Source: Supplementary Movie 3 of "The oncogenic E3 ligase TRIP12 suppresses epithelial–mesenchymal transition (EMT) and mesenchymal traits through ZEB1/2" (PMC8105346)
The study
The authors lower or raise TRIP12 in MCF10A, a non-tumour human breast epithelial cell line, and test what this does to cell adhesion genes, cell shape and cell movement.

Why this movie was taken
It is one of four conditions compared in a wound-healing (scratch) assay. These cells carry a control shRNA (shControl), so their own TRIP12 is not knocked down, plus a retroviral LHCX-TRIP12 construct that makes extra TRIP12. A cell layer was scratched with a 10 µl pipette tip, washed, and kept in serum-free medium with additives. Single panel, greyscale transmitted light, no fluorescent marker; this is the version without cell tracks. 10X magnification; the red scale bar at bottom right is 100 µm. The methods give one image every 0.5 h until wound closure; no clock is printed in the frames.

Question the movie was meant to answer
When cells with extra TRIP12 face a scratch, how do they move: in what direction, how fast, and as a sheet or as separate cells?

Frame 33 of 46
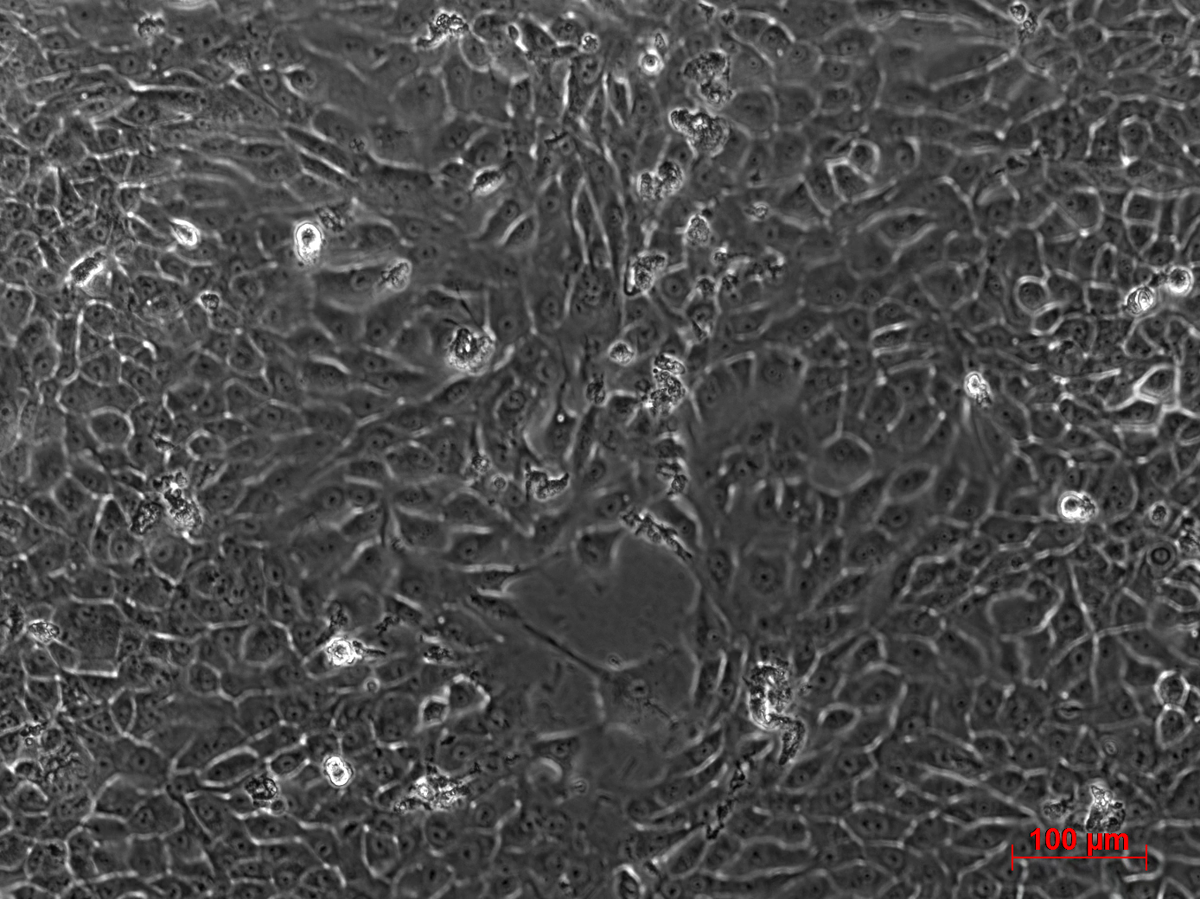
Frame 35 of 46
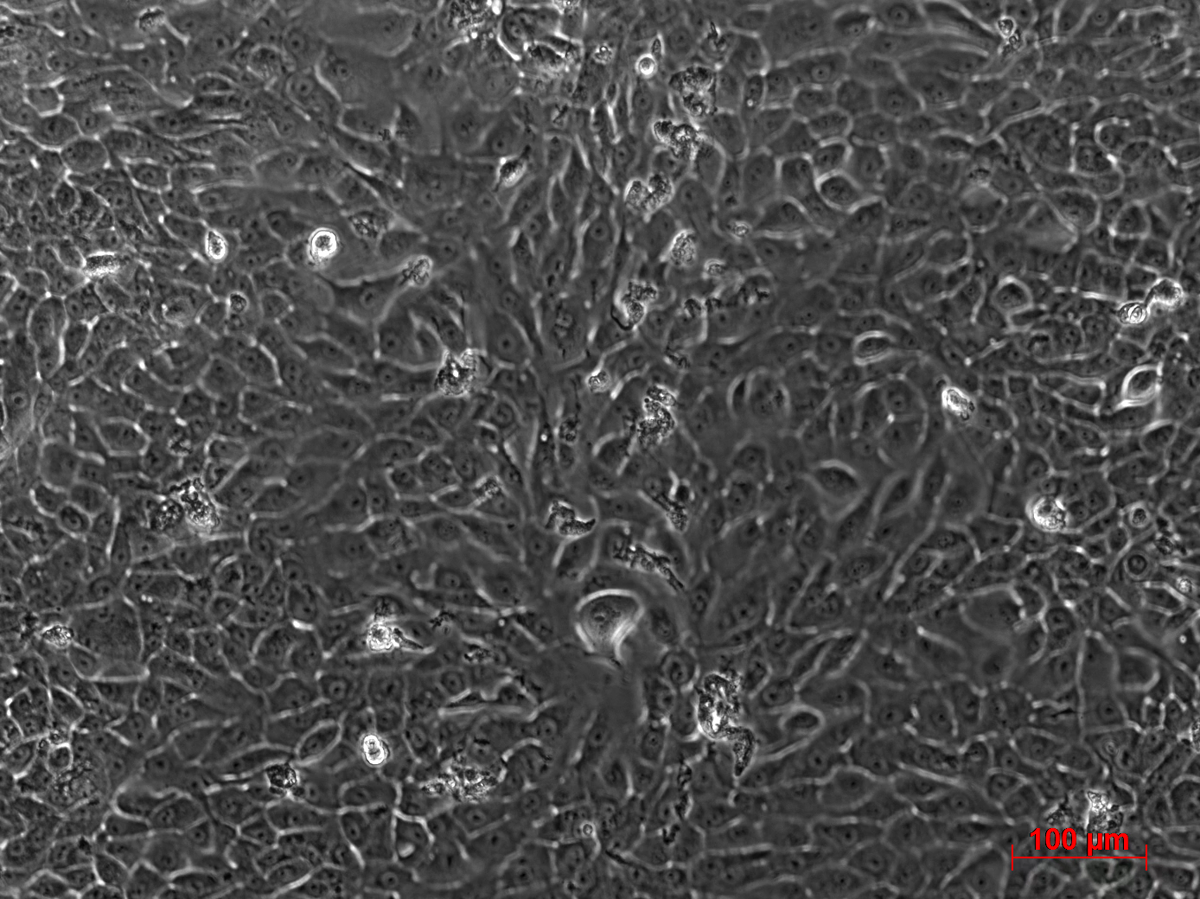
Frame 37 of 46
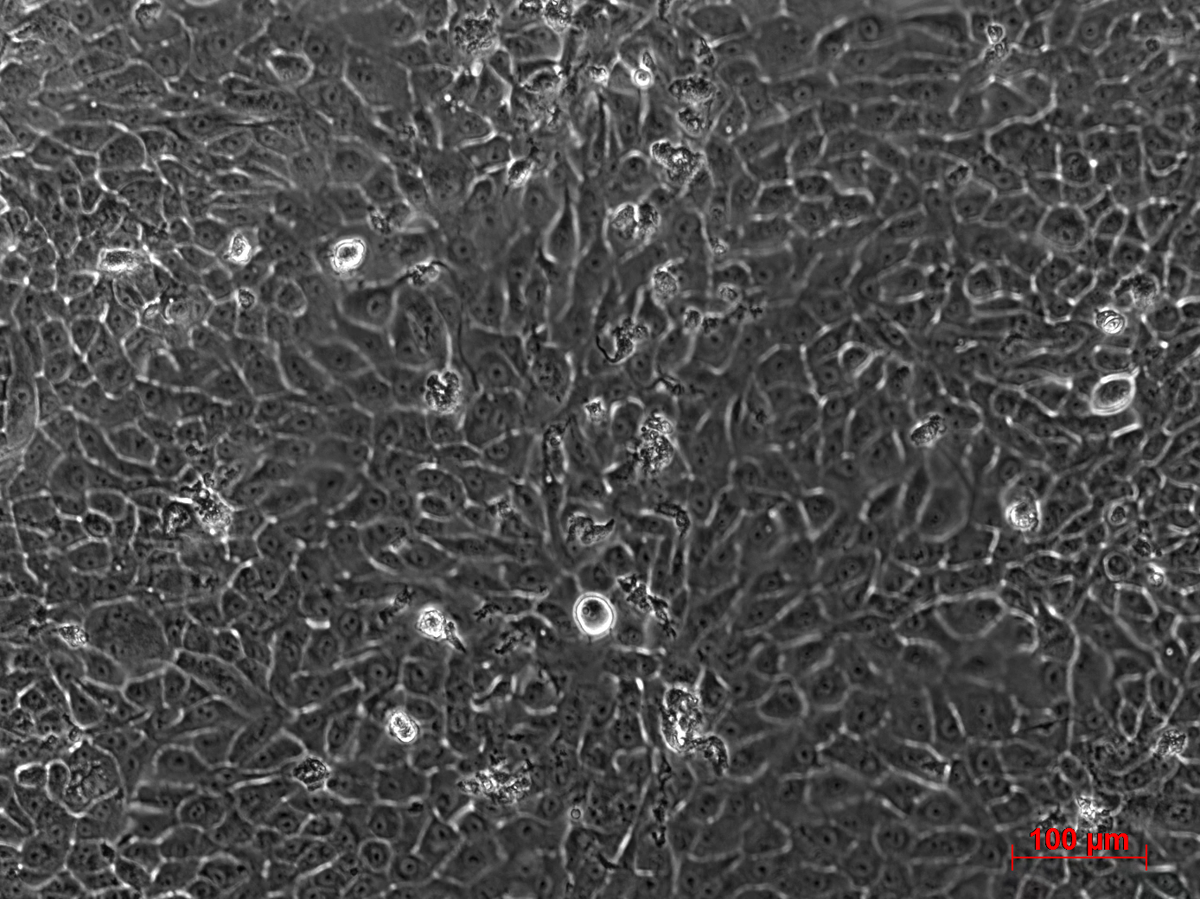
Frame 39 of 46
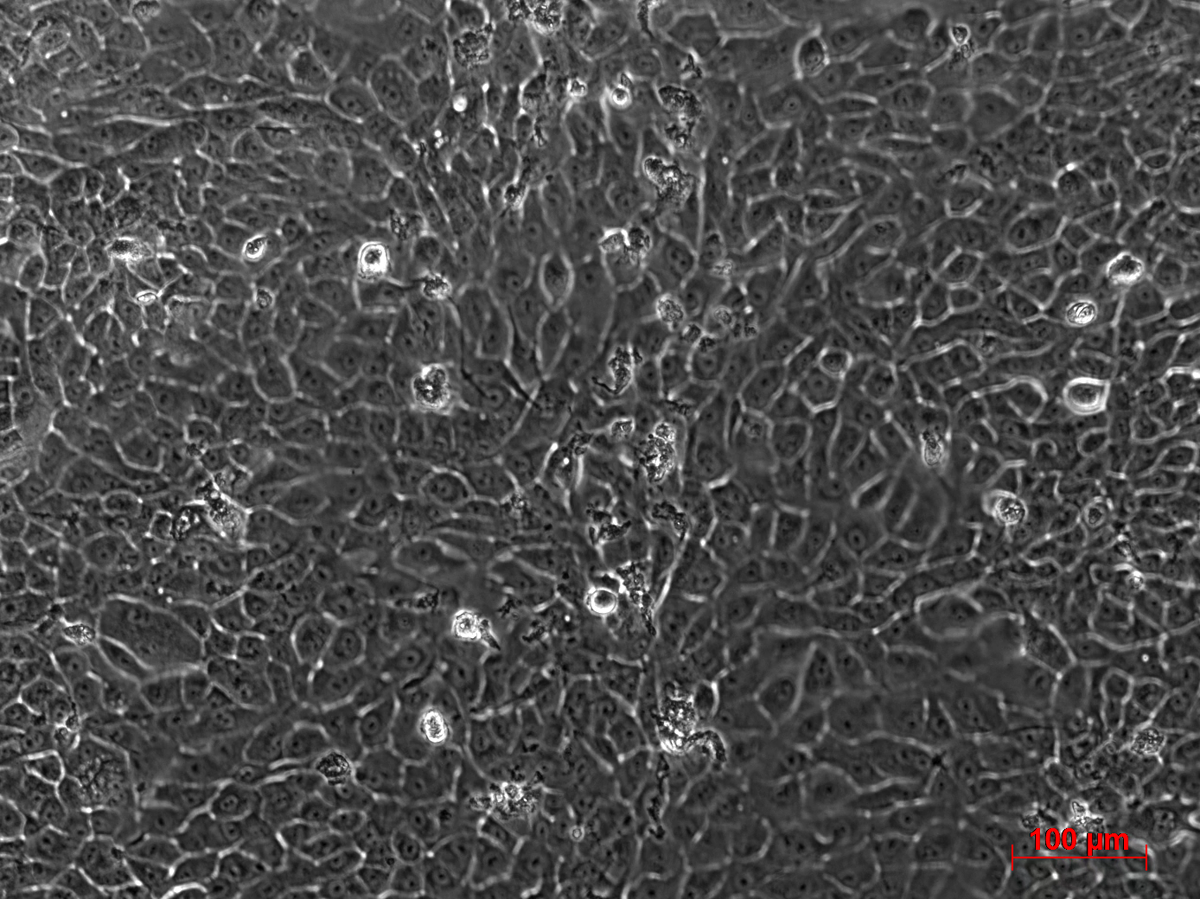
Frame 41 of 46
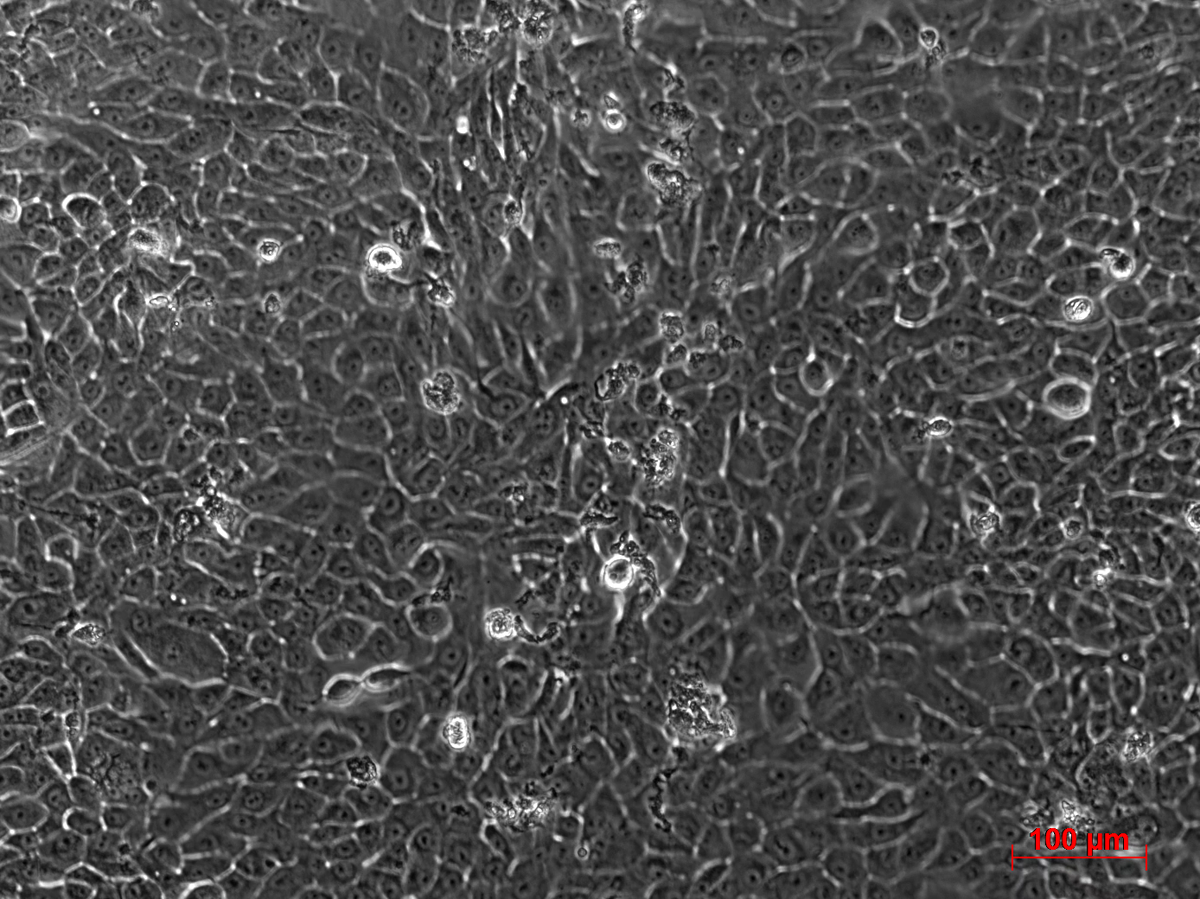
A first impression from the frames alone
A seam cell, probably the former leader, rounds for hours without dividing, then respreads as a large granular cell. Frames show a compact wedged cell (35), a bright sphere (37-39), a cup-like raised body (41-43) and a flat, granular oval with no daughters (44-46). Ordinary mitosis usually ends in two daughters within a couple of hours, so this is not a normal division, and lack of shedding argues against completed extrusion. Inference: transient lifting under crowding, failed mitosis, or a cell-in-cell event, since MCF10A is known to undergo entosis. Large final size alone is weak evidence, because the leader was already broad. Identity through the crowded seam is probable, not certain.

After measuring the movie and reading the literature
A cell at wound closure rounds, then flattens
As the last hole of a scratch in a breast-cell layer closes, one big flat cell caught there balls up for about three hours and then flattens again as one visible cell; why it does so was not tested, and partly similar episodes in other conditions give no sign that extra TRIP12 is needed.

First, the limits: this is one cell (1 of 1 followed) in one unlabelled focal plane. Tests of mitosis, lifting, engulfment or squeezing need DNA or membrane labels and z-stacks and could not be run. What follows is a confirmed sequence of shapes with an inferred explanation.

When a scratched epithelial layer closes, the last flat cells must give up their broad lamellae. One wide, granular, very thin cell can be followed across the remaining hole in frames 27-34. The hole shrinks from 56,000 um2 at frame 28 to 1,200 at 34 and zero at 35. At 35 the cell is a wedge without lamella; from 36 to 41 it is a phase-bright sphere, about 2.5-3 h at the stated interval; by 44-46 it is a flat granular oval. Its outlined area falls from 978 to 218 um2 and returns to 1,022-1,060 um2. One ring is found per frame in 36-43. The 34 to 35 step is the weakest, so leader identity is probable.

No daughters are visible, whereas six example divisions show a round cell for one or two frames, then a touching pair. An ordinary division is therefore unlikely.

Do other movies repeat it? Only partly. In 2 of 3 other conditions, 3 cells stay round for three or more frames and then flatten or elongate singly (vector control; rescue). None of the three shows the whole flat-sphere-flat sequence, one is only 3 frames long, and one stays phase-bright. The knockdown movie was undecidable. These cases give no sign that extra TRIP12 is needed, but do not establish a rate.

The best reading (about 0.55) is non-dividing rounding with respreading, known in interphase HeLa cells after partial loss of adhesion (PMC10165398). Timing with closure is seen; closure as the cause is untested, and the partial cases away from a seam weaken it. Also against it: the fitted diameter falls from 23.5 to 16.7 um between frames 37 and 39, which simple rounding does not predict; partial covering or a fit error near debris may explain it. Failed mitosis (about 0.25) stays open. Cell-in-cell release lacks a visible host, though live exit is documented (PMC5624876). Uncompleted extrusion overlaps with the favoured reading.

The source paper reports migration, dislodgement and velocity, not this event, in the passages and figure read; its tracked movie leaves the cell untracked. What remains new is small: one cell's rounding and respreading in time with scratch closure. Reversible extrusion of the last leader would be more novel, but one unlabelled cell cannot carry it.

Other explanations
(1) Failed mitosis / mitotic slippage, about 0.25. For: clean phase-bright sphere, 2.5-3 h, one large cell out; TRIP12 changes disturb division (PMC6972862), though slippage there follows depletion, and overexpression gave failure to divide and death. Against: a small round internal body at 37, 40, 41 and no visible plate, both weak at 10X. Not tested: needs H2B.
(2) Cell-in-cell (entosis) with release, about 0.07. For: live exit in 4 of 13 MCF7 cases (PMC5624876); the falling and rising outline could fit partial cover. Against: no host with crescent nucleus or vacuole seen.
(3) Live extrusion begun but not completed, about 0.05 as a separate process; it overlaps with the favoured reading and cannot be separated without z-stacks.
(4) Identity switch, about 0.05: the 34-35 step and debris at 39-42 allow it; one ring per frame and gradual area change argue against.
(5) Daughter hidden out of focus, about 0.03: no extra cell beside the oval, but a single plane cannot exclude it.
(6) Imaging artefact, below 0.01.

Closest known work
Nearest: PMC10165398 (opened). Interphase HeLa cells actively round after partial loss of adhesion and can respread on a substrate. Same: non-mitotic rounding and respreading. Differs: Accutase trigger, no closing layer. Left as new: only that one MCF10A cell does this in time with the end of scratch closure.
PMC6972862 (opened): TRIP12 overexpression hampers HeLa division (22 of 30 fail to divide and die); depletion prolongs mitosis, 36% of the failing cells slip. Differs: our cell is alive at the end.
PMC5624876 (opened): entosis in adherent A431/MCF7, inner cell exits in 4 of 13. Differs: no host seen.
PMC12571905 (opened): crowded MDCK cells shrink for about 6.5 min before live extrusion; few shrink without extruding. Differs: hours, not lost from the layer.
PMC5505699 and PMC11378474 (search abstracts only): mitotic rounding leading to entosis; crowding leading to jamming or live extrusion.

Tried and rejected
Rates per condition: ring tracks of 4 or more frames were 17 (main), 7 (movie 1), 48 (movie 2), 50 (movie 4), but strips show a mix of dead cells, debris, floating pairs and cell-in-cell-like bodies, so no rate or TRIP12 effect is claimed. Movie 4 (1138,269) rejected: respreading not shown. Author tracks could not test identity. Volume from diameter was not trusted, but the drop is reported as a point against. My earlier claim that the same full sequence repeats in other movies was too wide: only partial sequences were seen.

